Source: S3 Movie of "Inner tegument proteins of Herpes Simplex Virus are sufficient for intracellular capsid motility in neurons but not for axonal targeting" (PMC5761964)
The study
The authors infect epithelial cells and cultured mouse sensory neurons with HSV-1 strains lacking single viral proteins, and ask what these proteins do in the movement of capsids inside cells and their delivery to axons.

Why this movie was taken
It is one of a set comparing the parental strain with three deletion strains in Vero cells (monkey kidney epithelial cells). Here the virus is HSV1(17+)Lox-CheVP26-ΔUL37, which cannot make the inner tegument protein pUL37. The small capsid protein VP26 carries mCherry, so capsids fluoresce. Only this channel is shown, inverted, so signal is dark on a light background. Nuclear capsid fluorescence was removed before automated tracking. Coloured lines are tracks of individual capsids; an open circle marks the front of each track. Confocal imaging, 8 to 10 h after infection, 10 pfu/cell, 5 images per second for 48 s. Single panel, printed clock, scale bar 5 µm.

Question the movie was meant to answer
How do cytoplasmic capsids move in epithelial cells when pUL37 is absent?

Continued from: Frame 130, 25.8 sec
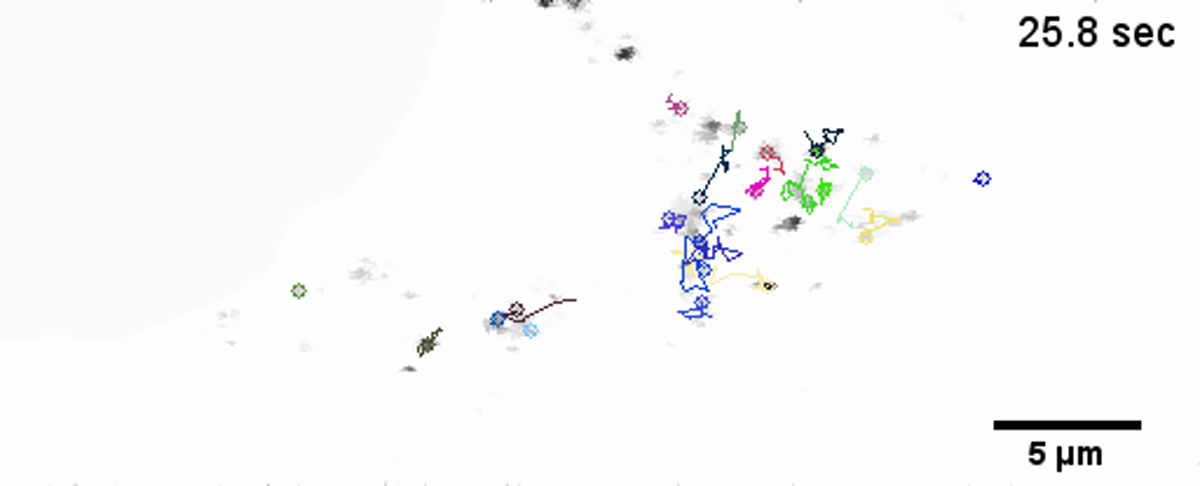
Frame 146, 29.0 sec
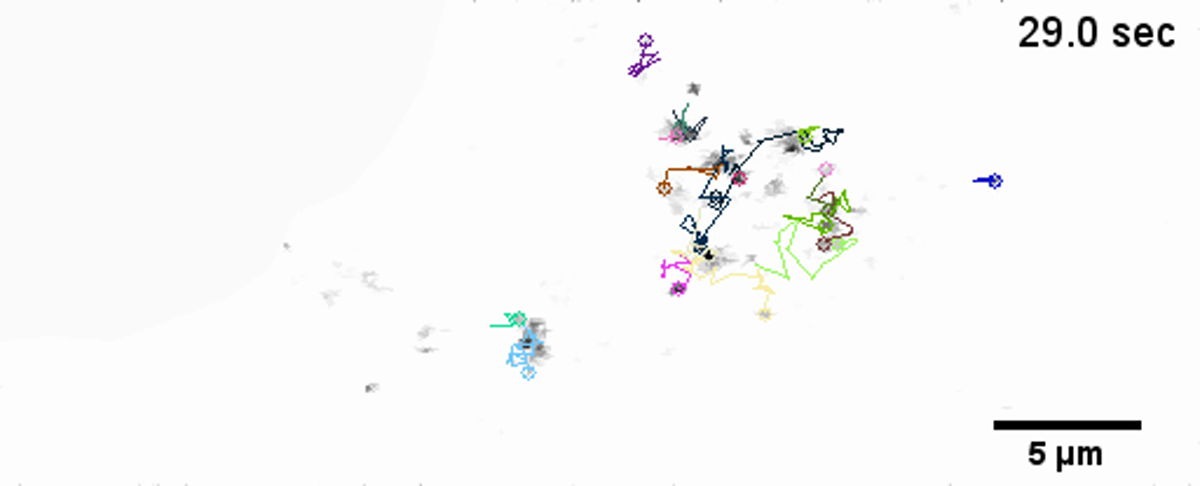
Capsids lacking pUL37 still make no convincing sustained run, and the one that slid toward the nucleus in the last note does not resume. It dithers within about a micrometre beside the near-nuclear patch for over 1.5 s before its track is lost, as if a brief motor pull ended or the capsid was caught there.

The cleanest confinement is far outside the group, where a solitary particle shuttles within about half a micrometre for 3.2 s. Low in the group, a capsid holds within about 0.4 µm for 2.6 s, then shifts roughly 1 µm, so its cage or tether is probably loose.

The largest net displacement, nearly 4 µm toward the nucleus in 3.2 s, has dynein-like phases separated by a pause. However, it joins a patch already present, and a new track opens near its start, so identities probably switched. Another track, moving over 2 µm outward, first takes a neighbour's place as that neighbour's track jumps aside, again suggesting serial mislinking.

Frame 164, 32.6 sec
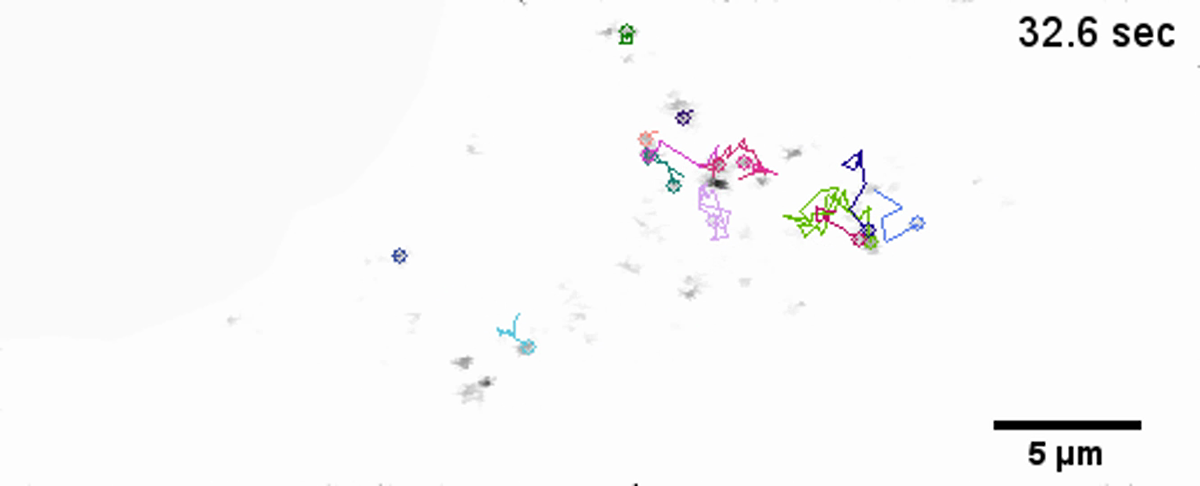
Capsids lacking pUL37 still turn back or stall rather than sustain a run. On the outer side of the group, one track slides about 2.5 µm in roughly 1 s, a motor-like pace, then bends outward and doubles back. It opens beside another tracked capsid, so a switch is possible. Below the group, where neighbours are fewer, a capsid zigzags about 2.5 µm over 2.4 s before it is lost, fitting diffusion or broken motor pulls. By contrast, a capsid at the group's upper side stays within about 1.3 µm for 3 s, again consistent with caging.

Three outer tracks converge on one faint patch within 0.6 s, one leaping about 2.6 µm; relinking is likelier than coordinated transport.

The near-nuclear patch gives way to several separate foci, so it was probably at least partly a loose crowd, not the fixed aggregate I suggested, although focus changes could contribute.

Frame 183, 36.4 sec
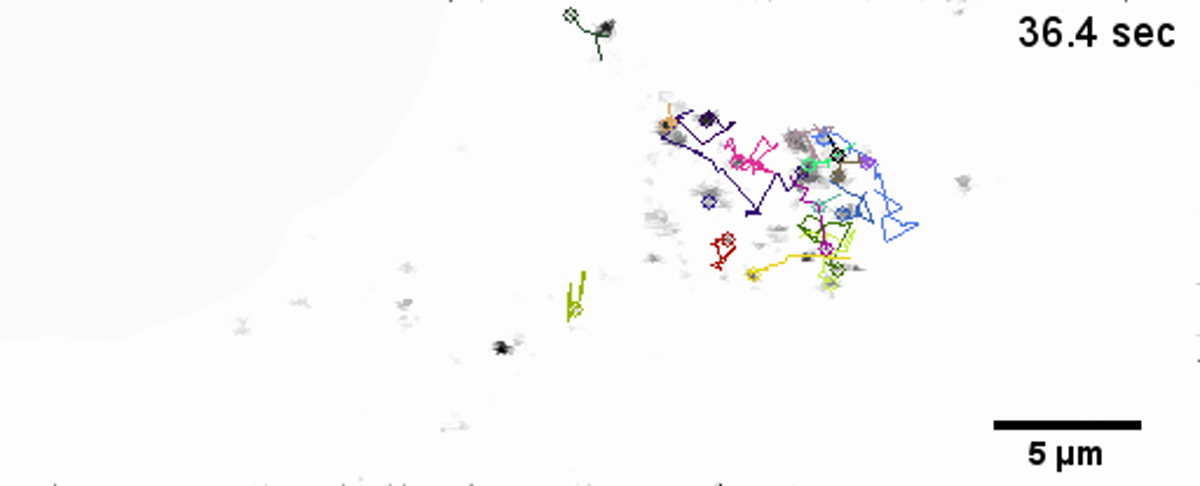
Capsids lacking pUL37 now give their longest run-like candidates, though neither clearly belongs to one capsid. Through the middle of the outer group, one track ends up about 4 µm farther from the nucleus in 2 s, then pauses and turns sharply. The average would suit kinesin, but the capsid did not glide: the track waits beside a bright patch for most of a second, then covers more than 2.5 µm in two 0.2 s leaps of about 6 to 7 µm/s. That is too fast for kinesin, and the bright patch stays behind, so the track almost certainly changed capsids. At the group's outer side, another track zigzags, moves about 3 µm partly toward the nucleus over 2 s, then stalls where another capsid already lay. A short dynein pull is possible, as is a switch.

Near the nucleus, where neighbours are sparse, one capsid holds within about 0.3 µm for nearly 2 s, then shifts about 1.5 µm outward and is lost, perhaps released from a loose tether or briefly pulled. In contrast, an untracked capsid beyond the group barely moves over the last 1.2 s, and one mid-group capsid wanders but ends almost where it began, again consistent with caging.

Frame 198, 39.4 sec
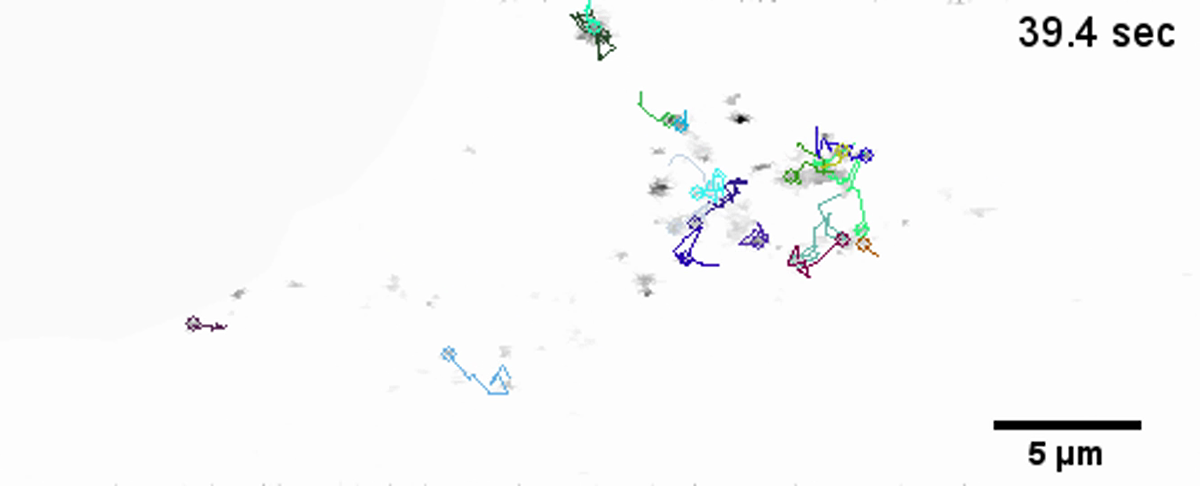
Capsids lacking pUL37 still turn short motor-like moves into stalls or reversals. Low in the outer group, a track that had headed almost 4 µm toward the nucleus doubles back by about half a micrometre and is lost, while the long outward candidate from the last note ends without extending further.

The cleanest new move is below the group, where neighbours are sparse: one capsid dithers within about a micrometre for 0.8 s, then shifts about 2 µm toward the nucleus in 0.6 s. The average pace is at the upper end for dynein, but the steps are uneven, with a near-halt followed by 1.1 µm in 0.2 s. A faint punctum near its start leaves a track switch possible, and the interval ends too soon to show whether it continues. A nuclear-edge capsid likewise holds nearly still for over a second before shifting almost 1 µm along the edge, perhaps released from a loose tether or briefly pulled.

Above the group, one capsid stays within about 1.5 µm for 3 s, and a mid-group one within about 1 µm for 2 s, again consistent with caging.

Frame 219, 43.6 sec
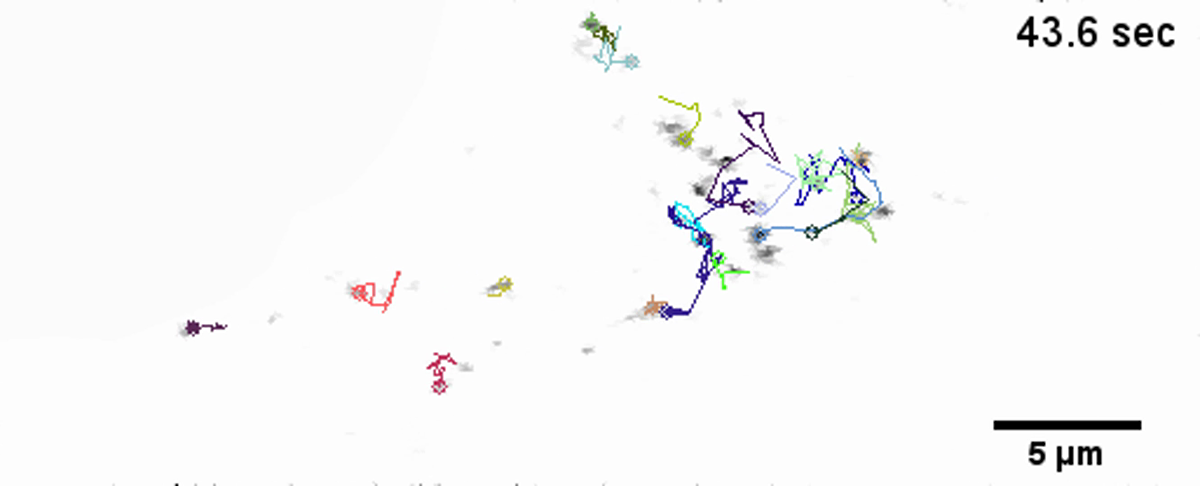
Capsids lacking pUL37 still fail to prolong their motor-like moves. Below the group, the one that had moved about 2 µm toward the nucleus jumps back by about 1 µm in the next 0.2 s, hovers within about a micrometre by 40 s and is soon lost, which fits a back-and-forth excursion or swapped identities better than a run. A nearby track then zigzags about 3 µm outward in 2 s, but other capsids lie close by, so a switch is possible. The nuclear-edge capsid, after its earlier shift, holds within about 0.3 µm for over 4 s, as if caught again.

The most suggestive new movement is on the outer side of the group, where three tracks follow nearly the same route toward the nucleus, covering about 2 to 4 µm in 0.6 to 1.4 s. Capsid patches also appear near the inner end, so brief dynein pulls along a shared microtubule are conceivable; serial switching between neighbours is at least as likely, and the interval ends before showing whether they continue.

By contrast, an upper-side capsid loops within about 2 µm for over 3 s, consistent with loose caging.

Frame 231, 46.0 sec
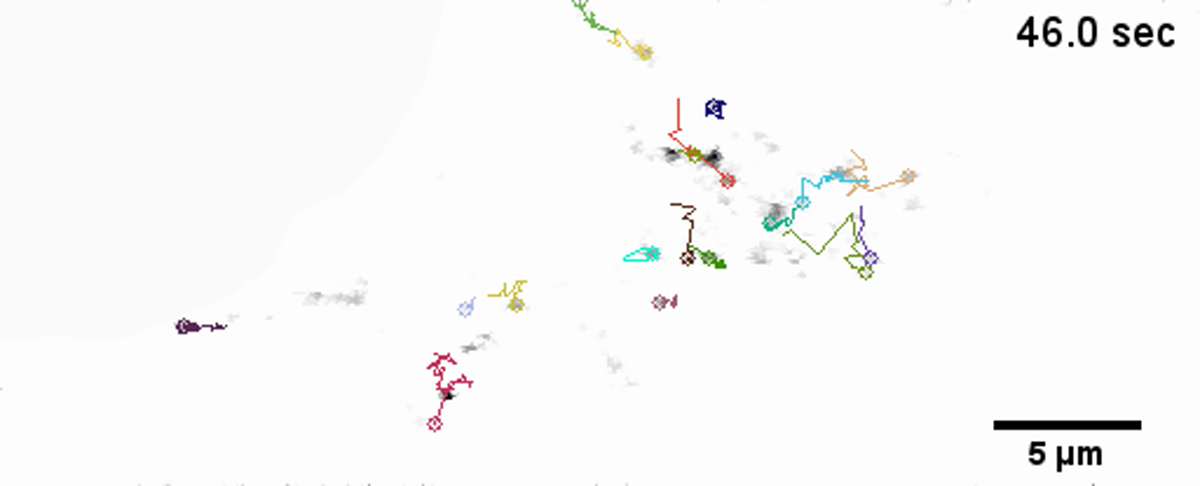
Capsids lacking pUL37 do not extend the shared route I raised as a possible microtubule path on the outer side of the group, which weakens that idea. One of its tracks dithers within about a micrometre of its inner end, another turns back outward, and both are lost by 45.6 s. A new track runs outward along the same path, so serial switching between neighbours now looks likelier than dynein-driven runs.

The best new candidate leaves an outer patch and moves about 2 µm toward the nucleus in some 1.6 s, unevenly, with slow stretches. A short dynein pull would fit, but capsids lie near both ends. Two other long steps, along the upper side and below the group, leave strong puncta behind and probably changed capsids.

The nuclear-edge capsid still barely moves after more than 6 s, and one above the group stays within about half a micrometre for 2 s, consistent with tethering or caging. Near the nucleus a track ends while faint signal remains there, so that capsid need not have departed.

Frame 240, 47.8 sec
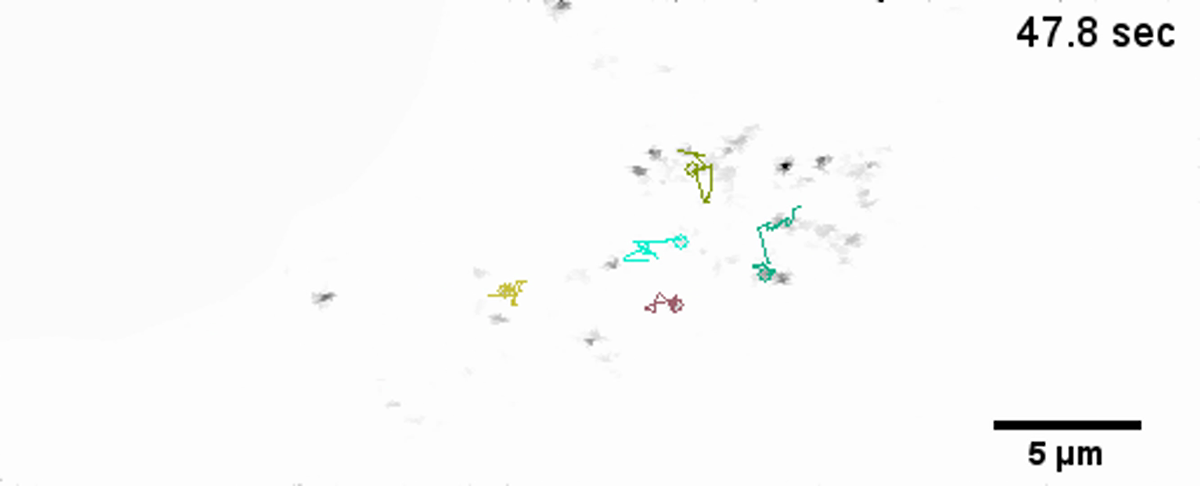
Capsids lacking pUL37 end the 48 s without an unambiguous sustained run. On the outer side of the group, one track heads about 3 µm toward the nucleus in 0.6 s, but it reaches a spot where another track has just hopped over 1 µm in a single step. Such speed and convergence suggest switched identities; the hopping track then holds within about half a micrometre. At the group's upper side, a capsid drifts just over 1 µm in about a second, then returns in 0.2 s. Another shifts outward by about 1.5 µm in the last 0.6 s, but 1.1 µm of that is one 0.2 s step, again faster than motors usually go, and the movie stops before testing it.

The nuclear-edge capsid stays put until its track ends at the close, after about 8 s in place, favouring a tether. The one caged above the group leaps about 1.8 µm onto an existing patch, probably mislinking.

Overall, confinement and reversals dominate: two successive steps of a capsid are about twice as likely to point backward as forward, the opposite of what a motor-driven run would give. Losing pUL37 probably makes motor engagement rare or brief, although tracking errors in crowded places also produce reversals.

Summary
HSV-1 capsids that leave the nucleus normally use inner tegument to engage dynein and kinesin and reach membranes that envelop them. Here, mCherry-VP26 shows capsids without pUL37 already in the cytoplasm at 0 s, a smaller set mostly 3–6 µm from the nucleus and many in a looser group about 9–16 µm away. Through 48 s, many jostled within about 1–1.5 µm, and several filled in the same patch as their tracks lengthened (6.0 s). A few moved about 1.5–3 µm at a motor-like average pace, but these stalled, reversed or were lost (around 9, 22 and 25 s), and the fastest parts were single steps of 1 µm or more in 0.2 s, too quick for ordinary motors. The longest candidates, nearly 4 µm (29.0, 36.4 and 39.4 s), ran through or into crowded capsids, so the tracker probably switched identities. One isolated capsid about 3 µm from the nucleus kept within about half a micrometre for its tracked first 10 s, and signal kept returning close to that spot to the end; another, at the nuclear edge, held nearly still for the last 8 s. The outer group neither dispersed nor travelled: its centre moved by only about half a micrometre and its width stayed about the same. Hindered diffusion and caging, with some tethered capsids and rare or brief motor engagement, probably explain this behaviour.

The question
The movie answers partly. Without pUL37, cytoplasmic capsids mostly move in short, undirected or back-and-forth excursions, and none makes an unambiguous sustained run. Confined tracks at 6.0, 13.2, 29.0 and 47.8 s show this best, as do reversals in sparse areas at 13.2 and 16.6 s. In the sparse cytoplasm nearer the nucleus, where mislinking is least likely, a capsid's next step continued within about 45° of the last in only about 14% of cases and reversed in about 41%; chance would give 25% each. In the companion parental movie, capsids outside the dense cluster continued in about 52% and reversed in about 28%, whereas the companion movie without pUL36 resembled this one. This suggests that directional persistence is what pUL37 loss removes. It is still one cell per virus, and in the parental movie's dense cluster steps also tended to reverse, so more cells and a repaired virus are needed to establish size and cause. Short moves at 25.8 and 39.4 s mean that rare motor engagement cannot be excluded, and focus loss and crowding could hide longer runs.

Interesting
1. Capsids keep occupying one outer region while individual foci rearrange (0.0, 19.0, 47.8 s). They might collect around an organelle or microtubule-organising centre, or form a loose aggregate. The persistence is clear; the cause is a guess. In other work, capsids lacking pUL37 did not associate with trans-Golgi vesicles (PMC3066548), so a Golgi explanation is less likely. Co-imaging Golgi and centrosome markers, with correlative electron microscopy, would distinguish these.

2. Brief motor-like slides go both toward and away from the nucleus. Other motor-binding factors, such as pUL36, which tethers incoming alphaherpesvirus capsids to dynein-dynactin (PMC5749899), might permit short pulls without pUL37. Confidence is low, because steps overall reverse more often than they continue and mislinking makes false slides. Sparse labelling, faster imaging, nocodazole, dynein or kinesin inhibition, and a virus lacking both proteins would test it.

3. Two capsids behaved as if held while others wandered: one about 3 µm from the nucleus, with signal recurring within about half a micrometre of its spot over most of the 48 s, and one at the nuclear edge for the last 8 s. They could be docked on the nuclear envelope, another membrane or a cytoskeletal structure, or be part of an aggregate. Their immobility is fairly certain, though the first was untracked after 10 s and flickered, so its identity is inferred from position; their attachment is unknown. Nuclear-pore and membrane markers with electron microscopy would show what holds them, and longer imaging whether they are released.

